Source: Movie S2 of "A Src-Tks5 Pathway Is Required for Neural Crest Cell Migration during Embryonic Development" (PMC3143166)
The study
The authors use morpholinos to lower the level of Tks5, an adaptor protein and Src substrate, in zebrafish embryos, and test what Src and Tks5 do in neural crest cells during development.

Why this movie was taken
It is one of a set of time-lapses comparing embryos injected with control morpholino, Tks5 morpholino, or Tks5 morpholino plus mouse Tks5 RNA (normal or mutated at the Src phosphorylation sites). By file order and caption, this one is the Tks5 morpholino embryo; no treatment is printed in the frames, so they cannot confirm it. It shows the trunk of a living Tg(sox10:RFP) embryo from 30 hours post fertilization. RFP (shown in greyscale) labels neural crest cells, both before and after they migrate. Single panel; each frame is a Z-projection of laser confocal images. One frame every 10 min for 1.5 h (10 frames; clock at bottom left). Scale bar 30 µm. No orientation label is printed.

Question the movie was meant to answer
How do the labelled neural crest cells behave over this time in position, movement and shape, including any protrusions?

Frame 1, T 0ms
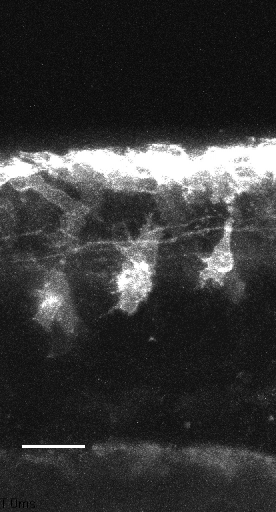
Trunk neural crest cells are leaving the top of the neural tube and moving ventrally into the embryo, where their descendants become neurons, glia and pigment cells. In zebrafish trunk generally, early cells take a medial path between somite and neural tube in one stream per segment, and later ones can also travel beneath the skin. A migrating cell pushes out actin-rich protrusions ahead, grips the matrix and pulls its rear along. Tks5, once phosphorylated by Src, scaffolds podosomes and invadopodia, actin structures that can degrade matrix, so lowering it tests whether crest cells need this machinery to protrude and advance.

At the start, sox10:RFP-positive cells are densely packed along the dorsal midline, while three ventral groups sit about 40 µm apart, consistent with segmental streams. These cells have already left the dorsal region, so migration is not abolished. The cell in the close-up is polarised, with a thin tail reaching back toward the dorsal population and short, ragged protrusions ventrally. The middle group is compact with spiky edges; the third spreads into a faint ventral fan. Thin longitudinal fibres crossing the streams are probably axons or nerve-associated processes. The weak ventral band is probably yolk. One frame cannot show whether any cell is advancing or stalled.

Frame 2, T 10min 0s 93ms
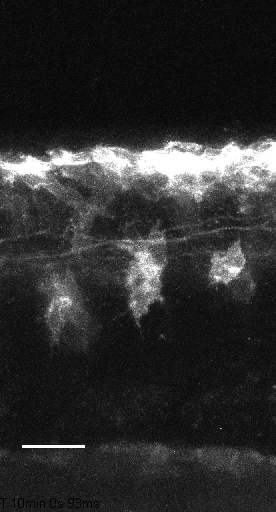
The crest cells are remodelling their edges quickly, but this has not yet carried the groups clearly ventrally. The polarised cell has lost the thin tail, roughly 20 µm long, that reached toward the dorsal population, and has become compact with a short dorsal point. Most likely its rear detached and actomyosin contraction pulled it in, although breakage or thinning of the process below detection is possible. Its ragged ventral protrusions also shortened and its ventral edge did not advance, so the tail loss did not produce a forward step.

The middle group did extend: it narrowed and sent a tapered, thread-tipped process several micrometres ventrally while its dorsal end stayed near the longitudinal fibres. The third group reshaped its ventral fan with little net gain. Protrusion and retraction therefore both persist here. All three groups shifted together along the body axis by about 5 µm, which is probably embryo drift rather than migration.

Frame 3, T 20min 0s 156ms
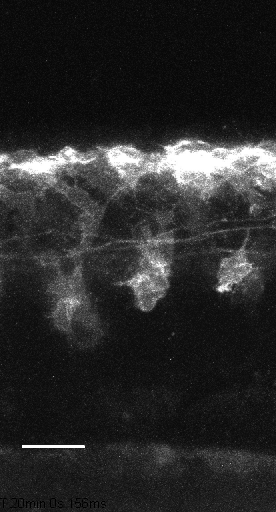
The crest cells keep swapping one protrusion for another without clear ventral progress. The middle group has withdrawn the tapered process it had just extended: its ventral end is now smooth and rounded, roughly 7–10 µm further dorsal, while a pointed protrusion several micrometres long has appeared on its flank. Probably the ventral extension failed to hold its grip on the matrix and actomyosin pulled it back as actin assembly shifted sideways.

The polarised cell again has a thin dorsal process, about 10 µm long, reaching the longitudinal fibres. This weakens the earlier idea of lasting rear detachment; the process either regrew, or persisted too thin or faint to detect. The cell's ventral edge has moved only a few micrometres, ending in a bright, blunt tip.

The third group has softer ventral edges but little net gain; its link to the dorsal population is clearer, possibly through a change in imaged depth. The shared axial drift continues. Motility machinery is thus active, but poorly converted into advance so far.

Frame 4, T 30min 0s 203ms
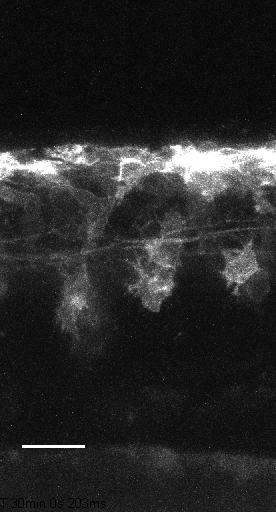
The crest cells remain highly protrusive but are not advancing, now sending short protrusions in several directions instead of one dominant one. The formerly polarised cell has become star-shaped: its dorsal process has shortened to a point, its bright, blunt ventral tip has gone, and small spikes surround the body. Its front-rear polarity has probably weakened, with actin assembly spread around the edge, so traction is not focused ventrally. The repeated loss and return of its dorsal process also argues against the clean rear release suggested earlier.

The middle group replaced its single flank protrusion with several ragged ones and looks more open inside, yet its ventral end stays at about the same level. The third group's faint ventral edge has hardly moved.

Dorsally, one bright cluster has thinned, leaving a sharp process or cell edge about 10 µm long pointing ventrally. Premigratory cells are probably rearranging or spreading, though a change in imaged depth could contribute; no new cell has clearly left.

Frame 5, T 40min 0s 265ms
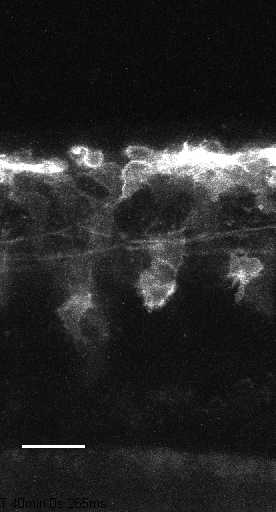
The crest cells are still trading protrusions for little ventral gain. The middle group has withdrawn its ragged flank protrusions and rounded into a compact, smoother-edged mass around a dark interior, yet its ventral end stays at the same level, so this retraction did not pull it forward. The star-shaped cell has lost its dorsal point, leaving no detectable link to the dorsal population, and now bears several thin ventral processes, the longest reaching a few micrometres further. Its polarity has probably refocused ventrally, so the earlier loss was temporary, but its body has not followed. The third group's faint fringe reaches perhaps 7 µm further ventrally, though a depth change could reveal it.

Dorsally, the sharp process noted earlier now looks like the margin of a cell, tapering a few micrometres further ventrally toward the third group's stream. Nearby, two rounded, bright-rimmed profiles have appeared, possibly recently divided cells or cells rounding up; no division was seen.

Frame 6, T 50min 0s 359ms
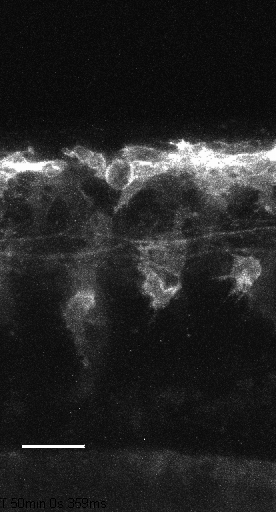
The crest cells' most striking change is now dorsal: a round, bright-rimmed cell about 12 µm across occupies the gap in the premigratory population, where only a dim cell outline was visible before. That cell has probably rounded up, perhaps to enter mitosis, although a cell moving in or changing depth could look similar; no chromosomes are labelled. The two small rounded profiles nearby have given way to a flatter, elongated shape with a pointed end, so those cells have probably respread, as daughters do after division, though rounding alone would also fit. Beside them, the dorsal cell margin has drawn out into a tapered process, its tip a few micrometres further ventral.

The migrated cells still gain little. The star-shaped cell lost its longest ventral process and extended a thin one sideways along the body axis, but it keeps short ventral spikes and a smooth, rounded dorsal side with no detectable link to the dorsal population, so it remains partly polarised without being carried ventrally. The middle group developed a notched ventral edge and a fine ventral thread, but its main end stayed level. The third group's ventral part narrowed into a faint, bright-tipped process lying within its existing fringe, which itself reached only a few micrometres further.

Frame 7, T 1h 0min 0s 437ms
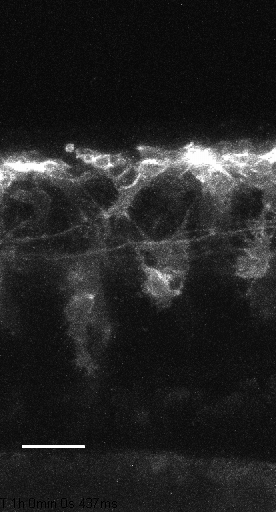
The crest cells are still reshaping without advancing together, and the main change is around the star-shaped cell. Its sideways process and ventral spikes are gone and its ventral edge lies roughly 8 µm further dorsal, probably because its contacts released and contraction pulled it in. At the same time a band about 10 µm wide now joins it to the dorsal population, across a gap that held no detectable link for the last 20 min. A second crest cell may have come down the same path and touched it, which in crest cells elsewhere makes protrusions collapse [PMC4893160]; the star-shaped cell sending a broad process back would look the same, and it lies near the edge of the imaged area.

The middle group closed its notch around a dark hollow and lost its ventral thread, yet its end stayed level. The third group's ventral part broadened into a clearer cell outline with a ragged tip a few micrometres further on, still within its earlier faint fringe.

Dorsally, the round cell has been replaced by two curved, bright edges. Division or respreading would both fit, but separate daughters are not resolved. A bright round body about 4 µm across now sits beside the premigratory cells, near where the pointed end had been, perhaps a shed fragment or part of a dying cell. The neighbouring tapered process widened and forked, and fine threads now link the dorsal region with the fibres beside the middle group. Several appeared together, so a change in imaged depth may have revealed some of them.

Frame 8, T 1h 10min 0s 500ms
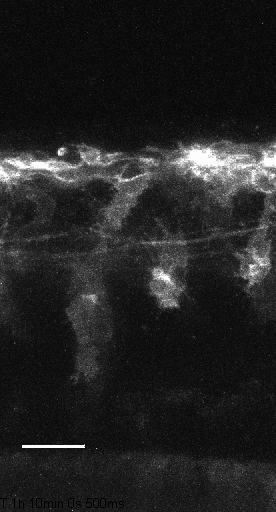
The crest cells are regaining some ventral ground, but mainly by remaking protrusions they had lost. The star-shaped cell has narrowed, grown ragged flank spikes and sent a tapered process ventrally, its tip about 6 µm beyond the previous edge, which roughly offsets the last retreat. The broad band joining it to the dorsal population persists, so it is more than a passing flicker, but whether it is a follower cell or the cell's own process is not resolved. The middle group contracted into a compact mass, bright relative to its neighbours, its hollow largely closed and its end at most a few micrometres lower. The third group gained about 4 µm at a tip fringed with short fingers.

The clearest directed change is dorsal: the forked process has filled out into a band about 10 µm wide, its front about 6 µm further ventral and reaching toward the third group's stream, probably a cell spreading into that path, though its body has not clearly left. The curved edges beside it now enclose a flatter profile, with no separate daughters resolved. The fine threads have faded, so they were transient or depth-dependent, whereas the small round body remains beside the premigratory cells. Another rounded, bright-rimmed profile has appeared above the star-shaped cell.

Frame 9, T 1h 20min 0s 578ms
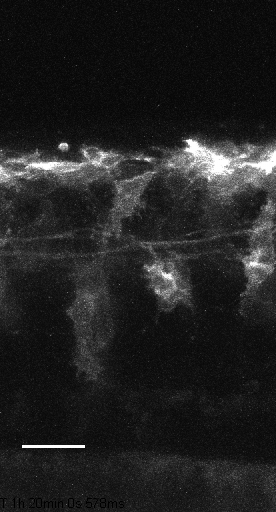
The clearest progress is now in the emerging dorsal cell: it narrows ventrally and its front moves about 5 µm closer to the longitudinal fibres, while fine spikes sprout from its flank. It is probably extending into the third group's stream along a path where dim crest signal already lay, though its broad body is still joined to the dorsal population.

Beside the star-shaped cell, a dim, sharp-edged sheet has spread about 7 µm along the body axis, ventral to its bright part. It is probably a thin, actin-driven lamella. Dim signal from a probably deeper cell already reached the same ventral level there, so the sheet may belong to that cell instead, and it does not show the star-shaped cell advancing: its bright tip has stayed level. The band joining it to the dorsal population is now continuous.

The middle group's compaction has reversed: it is wider and ragged, with a fine ventral thread and a thin dorsal process reaching the longitudinal fibres, but its main end gained at most a few micrometres. The third group's tip held level.

Among the premigratory cells, the bright cluster stretched into an angular, dorsally pointed shape, and the rounded profile above the star-shaped cell is gone, through respreading or a depth change.

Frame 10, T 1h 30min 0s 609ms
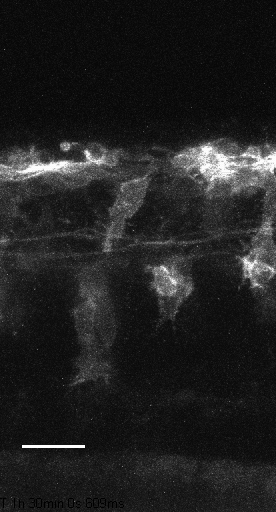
One premigratory crest cell now completes the clearest directed advance of the movie. The band spreading toward the third group's stream has become a smoother-edged, elongated cell whose tapered front reaches the longitudinal fibres, roughly 6 µm further ventrally and about 17 µm beyond its position 30 min ago. Most of its side spikes are gone, so actin assembly has probably focused into one leading process. Only a thin dorsal link is evident, suggesting that it is leaving, though release is not shown.

Beside the star-shaped cell, the dim sheet has withdrawn to its former margin, so it did not become a lasting step, probably because weak adhesions failed. Its bright part is spiky again and its tip has moved only about 2 µm dorsally. Faint signal persists below, so a second, deeper cell or a depth change may contribute. The middle group sent a thread-tipped process about 6–8 µm ventrally, while the third group flared into a spiked foot about 20 µm wide with little gain.

Protrusion therefore persists throughout, but most migrated cells gain little lasting ground. Judging Tks5's role requires the control and rescue movies.

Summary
Trunk neural crest cells leave the dorsal neural tube and move ventrally in segmental streams. They advance when actin-based protrusions grip the matrix and the body follows. Here, every visible migrated group kept protruding and retracting between 10-minute frames, but gained ground unequally. The star-shaped cell lost and regained ventral spikes, and its bright tip ended at its starting level; a dim sheet beside it spread at 80 min and was gone by 90 min. From 60 min a broad band joined this cell to the dorsal population, across a gap with no detectable link at 40–50 min, probably a second cell arriving or a new process. The middle group repeatedly extended and withdrew, gaining perhaps 5 µm at its tip. The third group's ventral tip ended roughly 15–20 µm further on, while its brightest region stayed near its starting level, so it mainly elongated. Dorsally, cells rounded and flattened, and one premigratory cell extended its front about 17 µm from 60 to 90 min, reaching the longitudinal fibres. All groups also shifted about 18–20 µm along the body axis, fastest at the start, probably through embryo drift or growth.

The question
The movie answers this partly. Labelled cells stay highly dynamic in shape, producing spikes, threads and broad sheets that often withdraw within 10–20 min (20, 50, 60 and 90 min). Ventral movement is limited and uneven: the star-shaped cell shows no net gain, the middle group little, and the third group clear elongation (0, 50 and 90 min). One dorsal cell advances steadily toward a stream (60 to 90 min) without visibly releasing. Protrusion is therefore not abolished, and inefficient conversion into movement is a plausible reading. In the control and Tks5 RNA rescue movies of this set, leading cells reach within about 10–20 µm of the yolk, and control cells carry long branched processes; here the third group stops about 30 µm short and the others about 60–80 µm, while in the phosphorylation-site mutant movie they also stay far short. This fits reduced migration with low Tks5, but each movie is one embryo, trunk levels may differ, and much of the difference exists at the first frame. Changes in depth and steady loss of signal blur some edges, and the star-shaped cell drifts to the edge of the imaged area.

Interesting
The emerging dorsal cell heads into the third group's stream, its front reaching the longitudinal fibres at 90 min. It may follow a path or cues left by earlier cells, or use the fibres as a substrate. Its direction is clear, the guidance speculative. In normal zebrafish trunk, leader cells direct each chain and only premigratory cells replace a lost leader [PMC4893160], so whether this cell is a follower or a new leader is worth asking. Ablating the leading cells or fibres separately, with longer imaging, would test this.

The star-shaped cell lost its protrusions just as the broad dorsal band reached it (60 min). Contact with an arriving cell could cause the collapse, or weak ventral adhesion could, with the band being the cell's own process. The timing is clear, the cause uncertain. Sparse or photoconverted labelling would show whose band it is, and an adhesion marker such as paxillin would test grip.

Rounded, bright-rimmed cells appear dorsally (40, 50 and 70 min), and the large one at 50 min later gives way to flatter profiles. A small round body, about 4 µm across, appears beside them at 60 min and stays. This could be mitosis before departure, rounding without division, a dying cell shedding a fragment, or depth change. My confidence in division is low; a histone reporter imaged every 1–2 min with full z-stacks and a cell-death dye would resolve it.

